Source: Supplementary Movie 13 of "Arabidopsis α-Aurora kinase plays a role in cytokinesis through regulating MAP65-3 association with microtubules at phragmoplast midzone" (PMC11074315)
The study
The authors ask whether α-Aurora kinase acts in plant cytokinesis, and compare the microtubule cross-linker MAP65-3 and its phospho-site variants in dividing Arabidopsis thaliana cells. The phragmoplast is the microtubule-based apparatus that builds the new cell plate.

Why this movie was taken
It is one of a pair of photobleaching (FRAP) recordings of phospho-defective (AA) and phospho-mimetic (DD) MAP65-3 during cytokinesis. The supplement lists this one as MAP65-3DD-GFP (altered at S528 and S570), expressed from the MAP65-3 promoter in the map65-3 mutant; the main text cites the two movies in the opposite order, so the variant is not fully certain. Single greyscale panel: the signal is the GFP fusion. A region was bleached with a 488 nm laser and imaged every 10 s on a confocal microscope (40x water objective). The printed clock (min:s) runs from -00:20 to 04:00, with negative times presumably before bleaching. No scale bar is visible in the frames checked.

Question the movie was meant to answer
Does fluorescence of this MAP65-3 variant change in the bleached region after photobleaching, and if so, how much and over what time?

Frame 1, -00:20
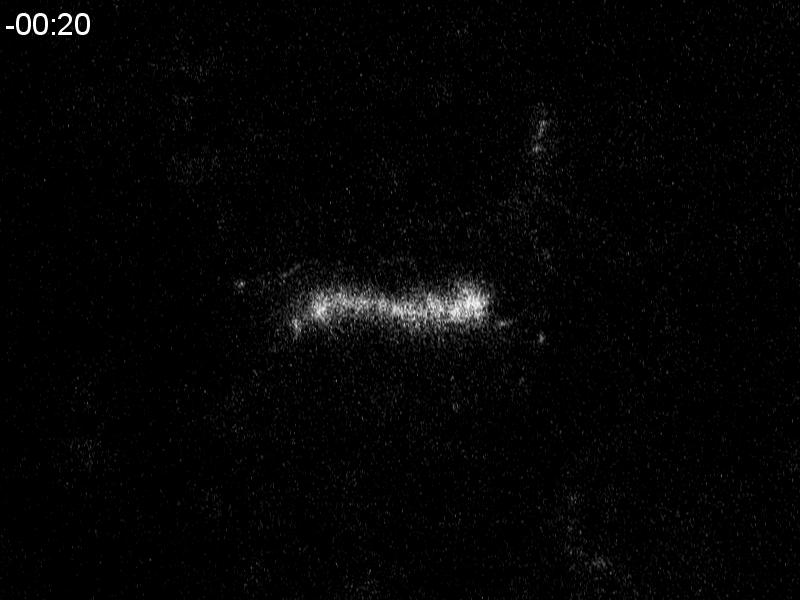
This Arabidopsis cell is in cytokinesis, and its phragmoplast is building the partition between the two daughters. Two opposed sets of microtubules meet with their plus ends near the division plane and guide vesicles there, which fuse into the cell plate. From other work, MAP65-3 cross-links the antiparallel overlaps at this midzone and so holds the two halves together. As the plate matures, microtubules are lost from the centre and added at the rim, so the array expands outward to the parent wall. Aurora phosphorylation is thought to weaken MAP65 binding to microtubules. This fusion, listed as the phospho-mimetic DD form though possibly AA, tests whether charge at S528 and S570 changes how long MAP65-3 stays bound. Bleaching will darken one part of the pool, and any return of signal would report exchange with unbleached protein.

Before the bleach, MAP65-3-GFP is concentrated in one band across the division plane, with little in the cytoplasm, so this variant still reaches the midzone. The band is unbroken but somewhat brighter at its two ends, which suggests an expanding phragmoplast whose centre has not fully cleared. Faint specks beyond the ends may be MAP65-3 on peripheral microtubules, but the noise leaves this uncertain.

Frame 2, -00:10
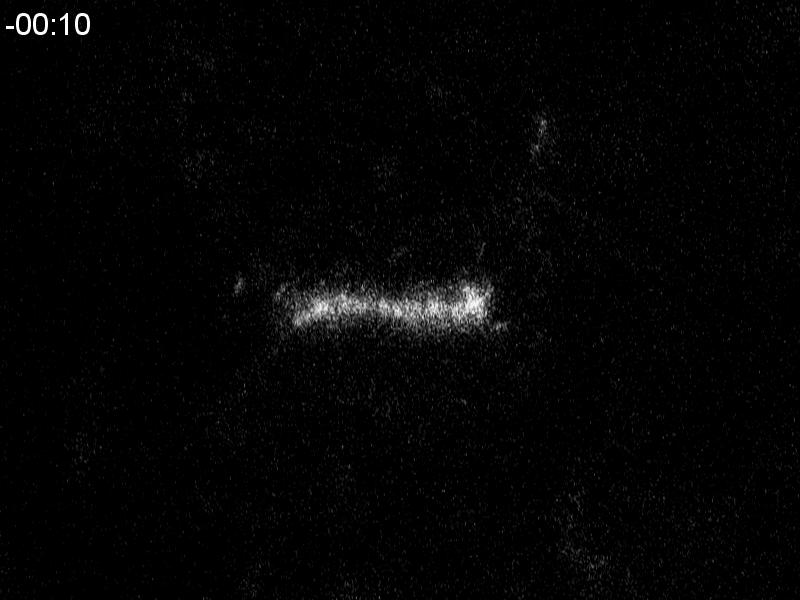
The midzone is close to steady state over these 10 s: MAP65-3-GFP keeps the same narrow band across the division plane, with similar brightness and still no gap at its centre. A steady band does not mean fixed molecules. In other plant cells, phragmoplast microtubules turn over within about a minute, so cross-linkers could be binding and leaving at equal rates without altering the total. Only bleaching can separate that balance from stable binding, and this frame adds to the baseline for it.

The small differences are at the rim. At one end, a spot that lay just outside the band now appears continuous with it, and the faint specks beyond both ends have shifted or faded. This would fit short-lived microtubules being added and captured into new overlaps at the leading edge, but noise or slight focus change could produce the same effect, so I would not yet call it expansion.

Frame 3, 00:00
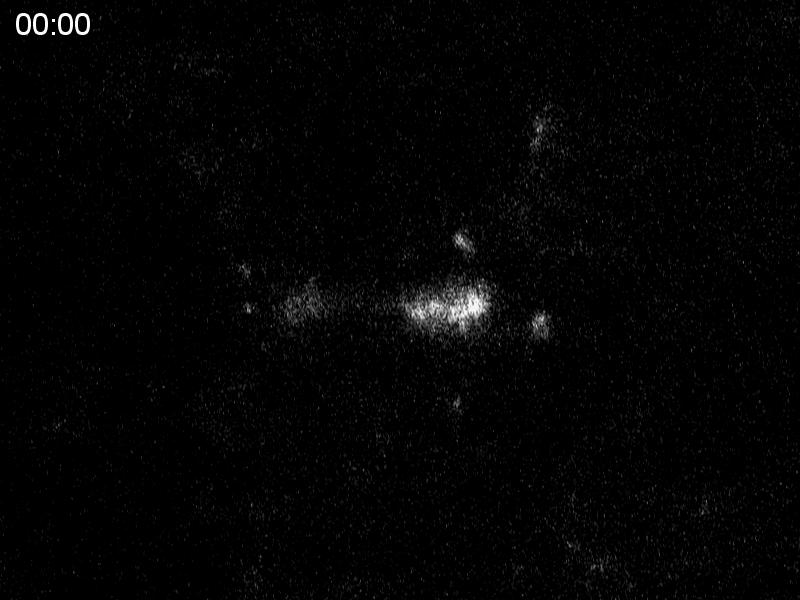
The phragmoplast now carries two optically distinct pools of MAP65-3. The laser has destroyed GFP across roughly half the midzone, and the band, unbroken 10 s earlier, falls to about a tenth of its former signal from near its middle toward one end. That end keeps a dim patch, probably only partly bleached, though fast early rebinding could contribute. Bleaching silences GFP without removing the protein, so the dark stretch is presumably still cross-linked and is not the centre clearing as the plate matures.

The other half stays bright up to a fairly steep boundary, so MAP65-3 did not mix freely along the plane during the bleach. That fits binding to microtubules that run across the plane, where sliding along a filament would not carry protein sideways. Refilling would then depend mainly on unbinding and on supply from the cytoplasm.

Discrete spots have appeared together in both daughters and beyond both rims. Such a simultaneous appearance suggests a slight focus shift at the bleach that brings existing bodies, perhaps organelles, into view, rather than new microtubule capture.

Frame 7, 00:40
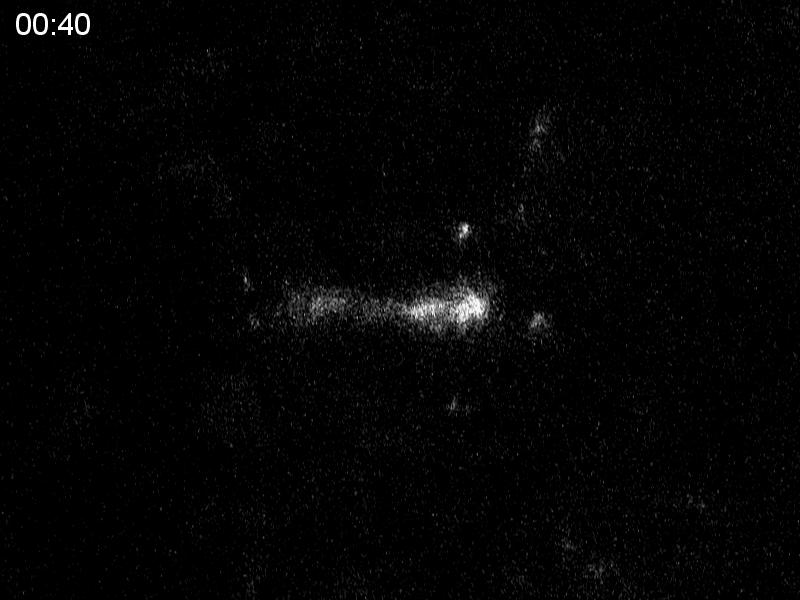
MAP65-3 in the midzone is exchanging: over 40 s the strongly bleached stretch rises from about a tenth to over a third of its pre-bleach signal, so bleached molecules are probably leaving and fluorescent ones binding in their place. Little returns in the first 10 s. By 20 s the outer patch has broadened inward, and by 40 s a dim band again links it to the bright half. Another plant MAP65, MAP65-1, also exchanges within tens of seconds on parallel microtubule bundles in vitro (PMC3578873).

The outer part gains more than the stretch beside the unbleached half, so protein is not simply spreading from that boundary. Supply through the cytoplasm fits better. Newly grown microtubules could also add binding sites, and recovery alone cannot separate this from unbinding and rebinding. The unbleached half dims slightly toward its inner side, as expected if it shares a limited pool, but imaging may bleach it too.

The band has not clearly lengthened. The outlying spots persist, and the brightest, beside the unbleached half, drifts slightly away from the midzone.

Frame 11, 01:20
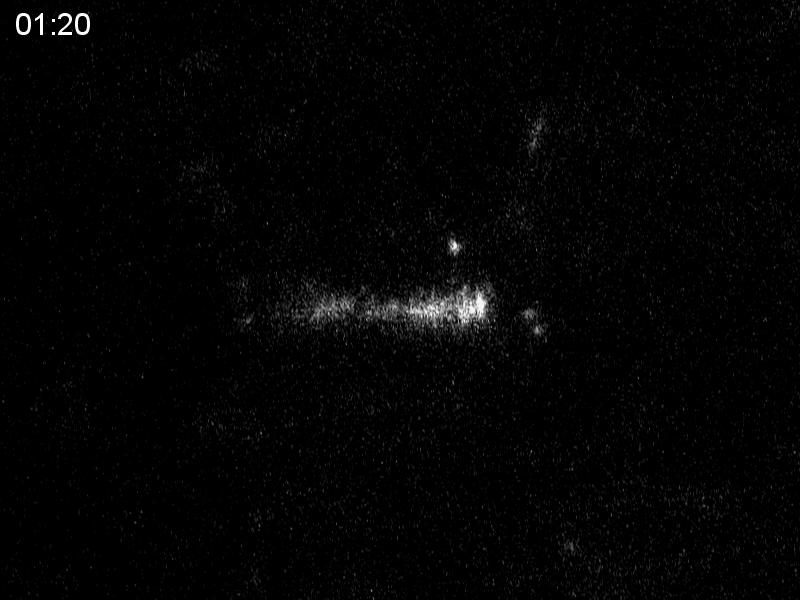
MAP65-3 keeps exchanging in the midzone, but net recovery has slowed: the strongly bleached stretch gains about a quarter of its pre-bleach signal by 00:40 and roughly another tenth in the next 40 s, reaching nearly half. Most of this gain lies next to the unbleached half, so the once steep boundary becomes a gradual slope. Protein that unbinds and soon rebinds nearby would produce this, so local redistribution probably contributes alongside the cytoplasmic supply I favoured. The unbleached half dims by only a few percent. The bleached half remains dimmer; slowly exchanging molecules could explain that, but so could a limited fluorescent pool or simply too little time.

The outermost bleached rim dims after 00:50, which exchange would not cause. Loss of rim microtubules or a slow focus drift could. The phragmoplast does not measurably lengthen, so growth of new overlaps at the rim is unlikely to dominate the refilling.

Of the outlying spots, the brightest approaches the midzone for about 20 s and then stalls, while another, on the opposite side of the plane, fades. They behave more like organelles or vesicles than microtubule ends, though their identity is unproven.

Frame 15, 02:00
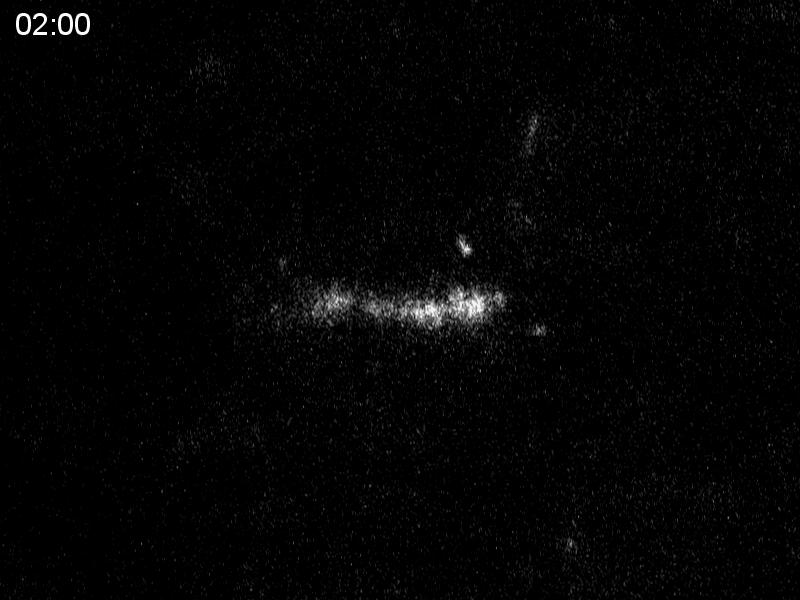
MAP65-3 continues to exchange across the midzone at nearly the pace of the previous 40 s: the strongly bleached stretch rises from just under to just over half of its pre-bleach signal. A clump in its outer part brightens most, and the stretch nearer the unbleached half also fills. The unbleached end loses some of its sharp peak, so the halves become more alike partly because the bright one dims, through sharing of the fluorescent pool, imaging bleach, slow focus drift, or a mixture. A narrow dim notch persists between the outer clump and the rest of the bleached half; sparse local microtubules or slow exchange there could explain it.

The clearest event is at the unbleached rim. Two spots beyond it come together by about 01:40, then one appears nearer the band at 01:50 and seems joined to its tip by 02:00, while the other stays outside. The small extension of the band is therefore probably this arrival rather than steady phragmoplast expansion. A short MAP65-3-coated microtubule bundle captured at the leading edge would fit, but an organelle or vesicle drawn there could look the same.

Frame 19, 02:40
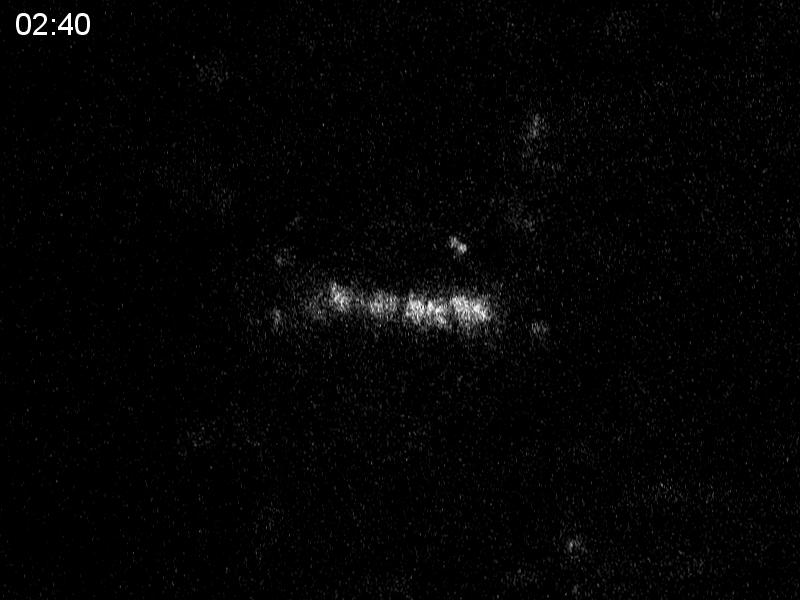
MAP65-3 in the midzone has not reached a plateau: the bleached stretch gains almost as much as in the previous 40 s, to just over six tenths of its pre-bleach signal, although the unbleached half dims over the same time. Fluorescence is still moving into the bleached half, and relative to the unbleached half it now stands at about four fifths. Imaging bleach or slow focus drift, as well as sharing of the pool, could account for the dimming.

The midzone increasingly resolves into about four clumps, which keep roughly the same places from 02:00 to 02:40. A narrow gap divides the unbleached half where a shallow dip was already present before bleaching, so it probably reflects a local scarcity of microtubule overlaps. The notch inside the bleached half lies where the band was level before bleaching, so slow exchange or rearranged microtubules remain possible there; sharper focus could exaggerate both.

The small extension at the unbleached rim is gone by 02:10, so whatever arrived there was not retained. A faint spot becomes clearer just beyond the bleached rim by 02:30 but remains separate, and the phragmoplast shows no clear expansion.

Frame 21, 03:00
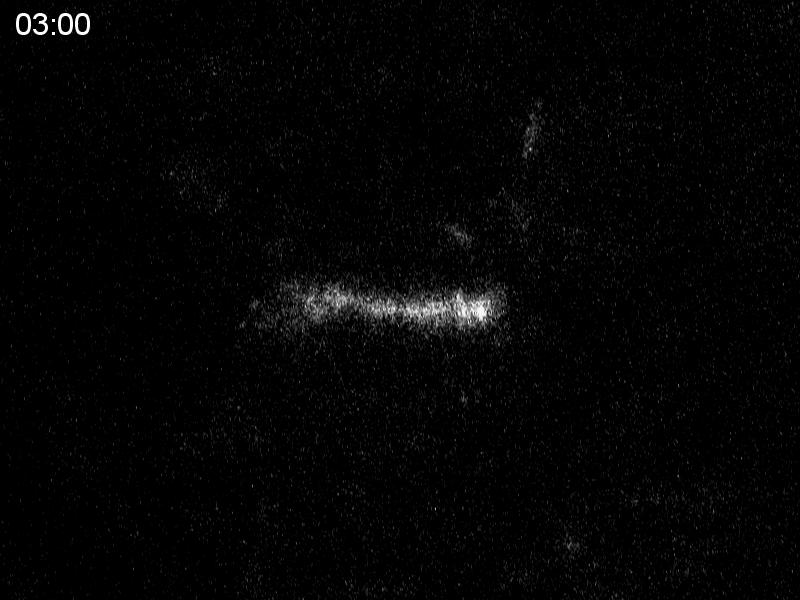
Exchange of MAP65-3 cannot be read across this interval, because the phragmoplast appears to come to a different focal level. From 02:40 to 02:50 the whole midzone dims slightly. By 03:00 the bleached and unbleached halves have brightened together, most of all at the bleached rim, which gains a faint, splayed extension, while the spots beyond the unbleached rim disappear and the compact body beside the unbleached half becomes a faint streak. Such simultaneous changes across the cell in 10 s suggest a focus shift, so I would not call this new binding or expansion. The unbleached half also regains much of the signal it had lost since the bleach, so a good part of that dimming was probably focus drift rather than protein drained into the bleached half.

At this level MAP65-3 forms a thin line through the middle and spreads wider at both ends. In other phragmoplasts, the younger leading edge is less ordered than the older interior, which may explain the flare, though blur could add to it. The clumps look more continuous, but the notch and the gap keep their places, so neither belongs only to the earlier level.

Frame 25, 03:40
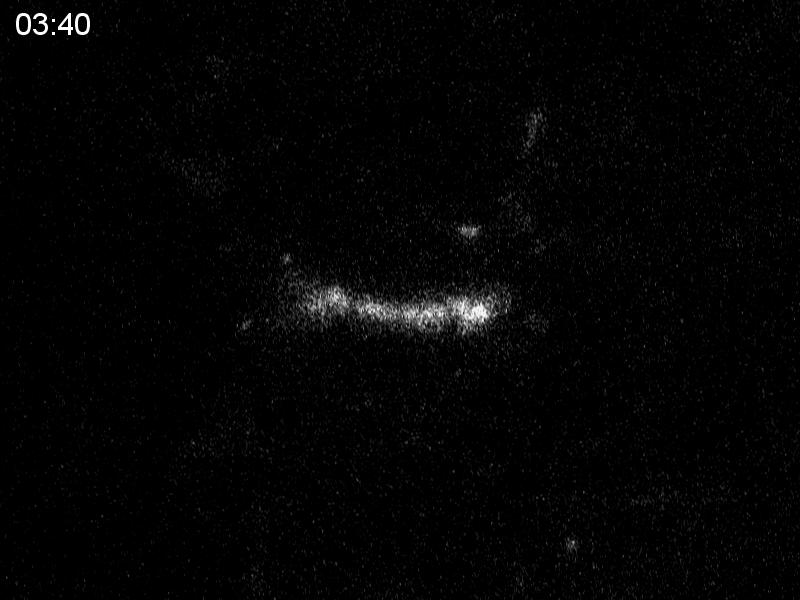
MAP65-3 still shows net exchange: comparing only frames since the apparent focus shift, the bleached stretch gains slightly while the unbleached half fades slightly, so it moves from about four fifths to nine tenths of the unbleached half's level, each taken relative to its own pre-bleach signal. The gain is small, as expected once bleached and fluorescent molecules are largely mixed, but it is not yet a plateau. The unbleached tip stays brightest, as it was before bleaching.

The notch inside the bleached half keeps its place to 03:40. Uneven microtubule overlaps that persist while MAP65-3 turns over fit this, although the band was level there before the bleach.

The midzone also bows progressively, its centre moving toward one daughter while its ends hold place. A bending plate could do this, as could slow focus drift through a curved one.

At the bleached rim, the diffuse flare fades while a small spot, present from 03:10, stays just outside it, and another is clear by 03:40. Short-lived microtubules at a loosely ordered leading edge could do this, as could small focus changes. The phragmoplast does not clearly lengthen. The streak beside the unbleached half becomes compact without approaching the midzone, more like an organelle than a captured bundle.

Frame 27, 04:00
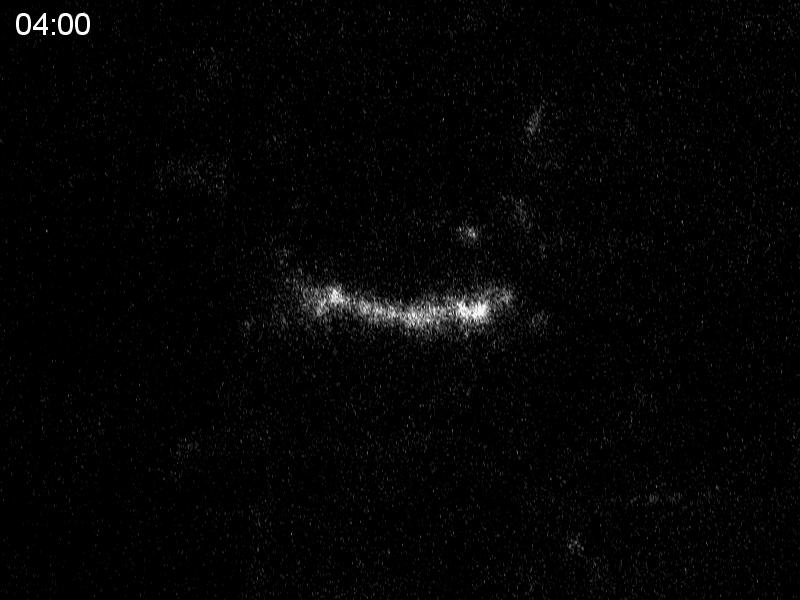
MAP65-3 ends the recording still concentrated at the midzone, and the bleached half is still filling slightly: its strongly bleached stretch reaches about four fifths of its pre-bleach signal, almost level with the unbleached half when each is compared with its own start. The clump near the bleached rim brightens most. The unbleached tip remains brightest, but it was brightest before bleaching, so this alone does not show a stuck pool. The notch inside the bleached half remains at 04:00, so it is a lasting feature of the recovered midzone.

The bowing of the midzone toward one daughter increases further. At the unbleached rim, a haze already present at 03:40 sharpens into a short, dim extension bending toward the opposite daughter. New overlaps at the leading edge could do this, but so could a slight focus change; the spots beyond the bleached rim fade meanwhile, and neither shows sustained expansion.

Overall, about half of the lost signal returns in roughly a minute and a half and more than three quarters by four minutes, while the phragmoplast keeps its length. The companion variant regains less than a fifth over the same time, so the two differ clearly in exchange, though each recording is a single cell.

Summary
In this Arabidopsis cell, a phragmoplast is building the partition between two daughters. From other work, MAP65-3 cross-links antiparallel microtubules at its midzone. Before bleaching (-00:20 to -00:10), the MAP65-3 variant forms a steady, continuous band across the division plane, so its altered sites do not prevent midzone binding. At 00:00 the laser darkens roughly half the band, leaving a dim outer patch. Fluorescence spreads inward from the outer patch by 00:20 and rejoins the bright half by 00:40. Recovery then slows but continues to 04:00 without a clear plateau. Unbinding and replacement by unbleached molecules, from the cytoplasm and neighbouring midzone, probably explain this, although new microtubules could also supply binding sites. Focus appears to shift at the bleach and again at 03:00; the unbleached half dims before 03:00 and partly rebrightens then, so much of that dimming was probably focus. By 04:00 the midzone is continuous apart from a lasting notch, bowed, and brightest at its unbleached tip, as it was before bleaching. The phragmoplast shows no sustained expansion, so rim growth is unlikely to dominate the refilling.

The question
Fluorescence clearly returns. The strongly bleached stretch falls to about 10% of its pre-bleach signal, then stands near 36% at 00:40, 47% at 01:20, 56% at 02:00, 64% at 02:40 and 80% at 04:00. About half of the lost signal is back in roughly a minute and a half, and more than three quarters by the end. Relative to the unbleached half, which ends near 83% of its start, recovery is almost complete, partly because the halves share one pool. The apparent focus shifts make these values approximate, and a fitted half-time varies from about 50 s to two minutes with the window and reference chosen.

In the paper's other recordings, the companion variant (listed as AA) regains only about a fifth of its lost signal in four minutes, much like MAP65-3-GFP in aur1 aur2, whereas the MAP65-3-GFP control in map65-3 regains over a third within two minutes and this cell about half. Slow exchange would be expected of a form that cannot be phosphorylated, so this pattern supports the supplement's label of DD for this movie. These are single cells, and replicated, corrected curves are needed to establish the effect.

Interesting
1. The midzone bows toward one daughter, mainly and progressively during the last minute. The forming plate or its microtubules may bend under uneven forces. Confidence is low to moderate, because focus drift through a curved plate would look similar. Z-stacks with a membrane dye would test it.

2. MAP65-3 returns in clumps with a notch that keeps its place from about 01:00 to 04:00, where the band was level before bleaching. Microtubules may have become sparse there, or their cross-linkers may exchange slowly. Confidence in the notch is moderate and in its cause low; imaging tubulin with MAP65-3, and bleaching single clumps, would show whether it lacks microtubules.

3. A compact spot stays beside the unbleached half, away from the midzone, from 00:00 to 04:00, varying in shape and brightness but never joining the midzone. It is probably an organelle, possibly autofluorescent, rather than MAP65-3 on microtubules. I am fairly confident that it persists, but not of its identity. Unlabelled controls, emission spectra and organelle or microtubule markers would distinguish these.

